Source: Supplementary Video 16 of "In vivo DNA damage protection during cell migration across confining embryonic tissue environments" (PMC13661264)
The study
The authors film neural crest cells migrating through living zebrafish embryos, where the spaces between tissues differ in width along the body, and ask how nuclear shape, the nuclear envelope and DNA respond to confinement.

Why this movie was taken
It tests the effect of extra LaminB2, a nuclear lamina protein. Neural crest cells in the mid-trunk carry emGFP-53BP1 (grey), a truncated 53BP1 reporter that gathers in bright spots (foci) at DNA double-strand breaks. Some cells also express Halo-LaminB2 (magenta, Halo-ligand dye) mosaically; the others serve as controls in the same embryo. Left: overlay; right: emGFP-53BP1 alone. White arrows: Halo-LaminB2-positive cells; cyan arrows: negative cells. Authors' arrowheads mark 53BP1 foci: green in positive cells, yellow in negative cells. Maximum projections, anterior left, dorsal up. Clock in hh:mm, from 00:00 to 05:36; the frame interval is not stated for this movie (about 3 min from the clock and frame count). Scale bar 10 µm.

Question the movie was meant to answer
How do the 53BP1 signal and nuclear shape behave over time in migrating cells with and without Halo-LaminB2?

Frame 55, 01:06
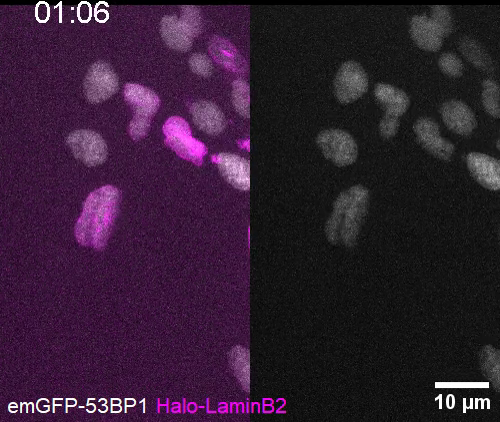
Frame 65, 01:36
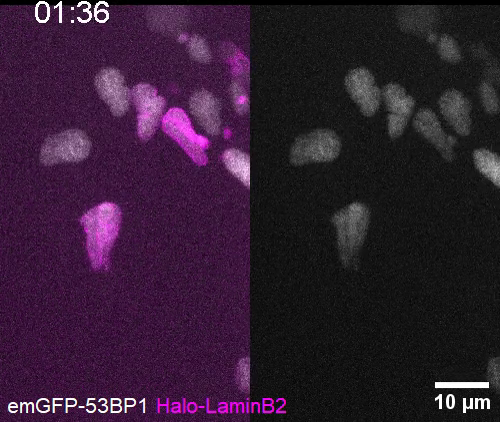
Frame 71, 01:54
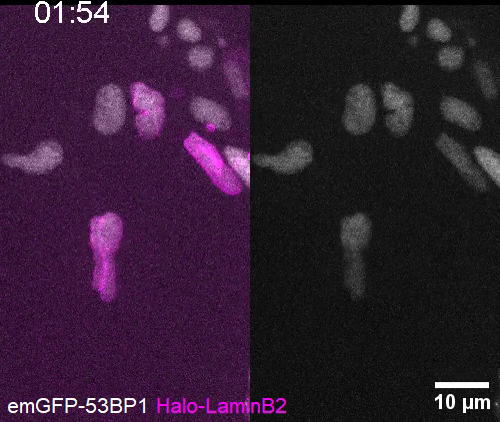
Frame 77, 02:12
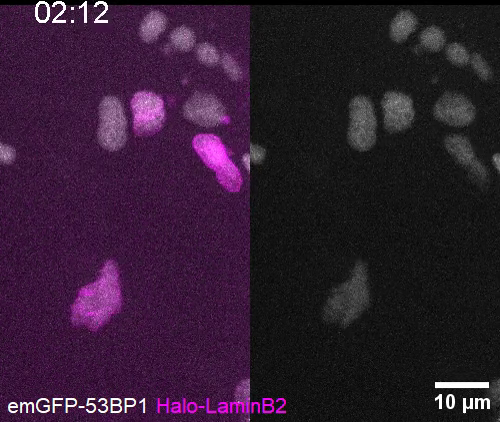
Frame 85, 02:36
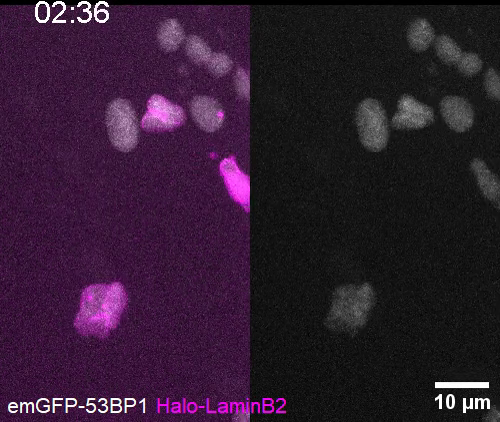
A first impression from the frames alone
The squeezing nucleus seems to lose diffuse 53BP1 and later recover it, so the focus-free passage may be a false negative. In the frames, this nucleus's 53BP1 pool dims as it passes through the hourglass stage. It is weakest at about 02:06-02:36, then looks brighter by 03:00 and stays so before the first focus at 03:30. LaminB2 stays strong throughout. In other confined cells, envelope rupture lets nuclear proteins, including repair factors, leak out until the envelope reseals. If that happened here, foci could not form efficiently during the squeeze, and the delay of about 80 minutes would reflect reporter re-import rather than late damage. This would revise the notes' reading that the squeeze and the breaks are uncoupled. No cytoplasmic haze is obvious, and thinning or a depth change could also dim a projected nucleus.

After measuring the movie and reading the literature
One squeezed nucleus dims; leakage not shown
In one filmed cell, a DNA-repair reporter looks dimmer as the nucleus squeezes between tissues, seemingly because the nucleus moves from a bright rear lobe into a dimmer front lobe, and we saw no sign of it spilling out, although leakage could not be tested directly.

Two decisive tests could not be run: a summed z-stack with a chromatin label, and a rupture reporter in this same cell. What follows concerns one nucleus.

The dimming is real. In the LaminB2-positive nucleus leading the stream, mean 53BP1 brightness falls from 43 to 27 grey levels between 01:30 and 02:09, then returns to 36 by 02:27 and 41 by 03:03. Integrated signal falls 22-27%. Two of three neighbours show no such dip; one falls 18% and recovers.

Leakage and re-import is not the better reading. Twenty to forty minutes before the minimum, the nucleus already has a bright dorsal rear and a dim ventral front, with similar LaminB2 in both. During the dip the front does not dim; it rises from 20-25 to 31-34 while the rear shrinks. The nucleus therefore loses brightness mostly as it moves into its dim part. A thin or deep lobe would look dim in a maximum projection, but that cause is inferred. No signal rise is seen around the nucleus at the dip, though I had no leaking 53BP1 nucleus to prove the measurement would catch one. LaminB2 rises together with 53BP1 afterwards, and their ratio, 0.64 before, stays at 0.50-0.53, so there is no 53BP1-specific recovery.

Several results cut the other way. The rear lobe itself dims, from 58 to 41, before it vanishes. The ratio's failure to recover is awkward for geometry as well as for re-import, and leaves room for some lasting loss. In Video 12 one deformed nucleus loses mean 53BP1 but not area-times-mean, which fits spreading, yet its nls-emGFP rises. An elongating negative nucleus in the main movie did not dim at all. Video 10's cGAS trace has an ambiguous transient rise.

As for the late foci, mean brightness was back to its early level about an hour before the first focus at 03:30, so a depleted pool does not account for the whole delay. Detection did suffer: simulated moderate foci (1.5x local signal) were found at 27-32% of positions around the dip against 67% before; strong ones (1.9x) at 52-85%; weak ones were mostly missed at all times. Absence of strong foci is believable, absence of moderate ones for about 15 minutes is not.

The paper reports a roughly 5% nls-emGFP leak without rupture, unaffected by extra LaminB2, and no notable 53BP1 increase after deformation. Its figure images could not be opened. Trailing-half bias of 53BP1 condensates (PMC11574006) and repair-factor mislocalisation after rupture (PMC8928808) are already in print.

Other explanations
1) Envelope rupture with leak and re-import (8%). For: transient drop, LaminB2 flat, dorsal lobe also dims. Against: signal 4-9 px outside the nucleus does not rise at the dip (0.5-0.6 at 01:54-02:09, 0.7-1.1 before, SE 0.12-0.15), where 20k lost units over 4,000-16,000 px should add 1.25-5 (calculation); the ratio does not recover. Weakness: this null has no positive control, as no leaking 53BP1 nucleus was available; out-of-plane, very thin or degraded signal would be missed. The ring does reach 0.97-0.98 at 02:12-02:15 and 1.3-1.4 at 02:27-02:39; the latter lies beside a faint separate object.
2) Small pore-stretch leak as in the paper (about 5% for nls-emGFP), adding to geometry: 20%; too small alone.
3) Real unequal distribution between lobes: 20%; fits the lobe pattern, no chromatin label to test it.
4) Reduced sensitivity for weak foci: partly true. Injected foci above the pre-focus maximum: 1.9x local signal 73-80% at fr 66-68, 52-85% at fr 72-80, 67-85% at fr 82-94; 1.5x 67%, then 27-32% at fr 72-76, then 33-80%; 1.0x 2-37% throughout. So moderate foci were about half as detectable for roughly 15 min around the dip. This follows from low brightness whatever its cause.
5) Whole-field bleaching or laser drop: 5%; 2 of 3 neighbours do not dip, 1 does by 18%.

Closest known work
Nearest is the source PMC13661264 (opened): a roughly 5% nls-emGFP leak at deformation without rupture, same cells; differs in reporter and size, and gives no 53BP1 pool curve in the passages read. PMC8928808 (opened): states that rupture mislocalises repair factors and shows cytoplasmic GFP-KU80 with cGAS entry in chick heart; the cytoplasmic signal is what is not seen here. PMC11574006 (opened in passages): in constricted cancer nuclei 53BP1 condensates form reversibly, biased to the trailing half; similar lobe bias, but condensates rather than a diffuse dip. PMC5156542 tried, not in the open collection. Left as new: only a one-nucleus description of unequal diffuse 53BP1 between lobes, not separated from projection.

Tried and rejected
Saturation (none in 53BP1), frozen frames (removed), panel offset (zero). Whole-field drop: unlikely but one of three neighbours dips. Cytoplasmic haze: no rise at the dip, no positive control. First injection test used a threshold below the background maximum and was discarded; repeated in a check. Video 7 as leak control: saturated. Video 10 cGAS: mostly low over the nucleus (31-41), but a transient rise at 00:57-01:03 (mean to 46, 95th percentile to 80) together with bright surrounding cytoplasm (ring to 124), which could be overlap or entry; it is not clean evidence against rupture.

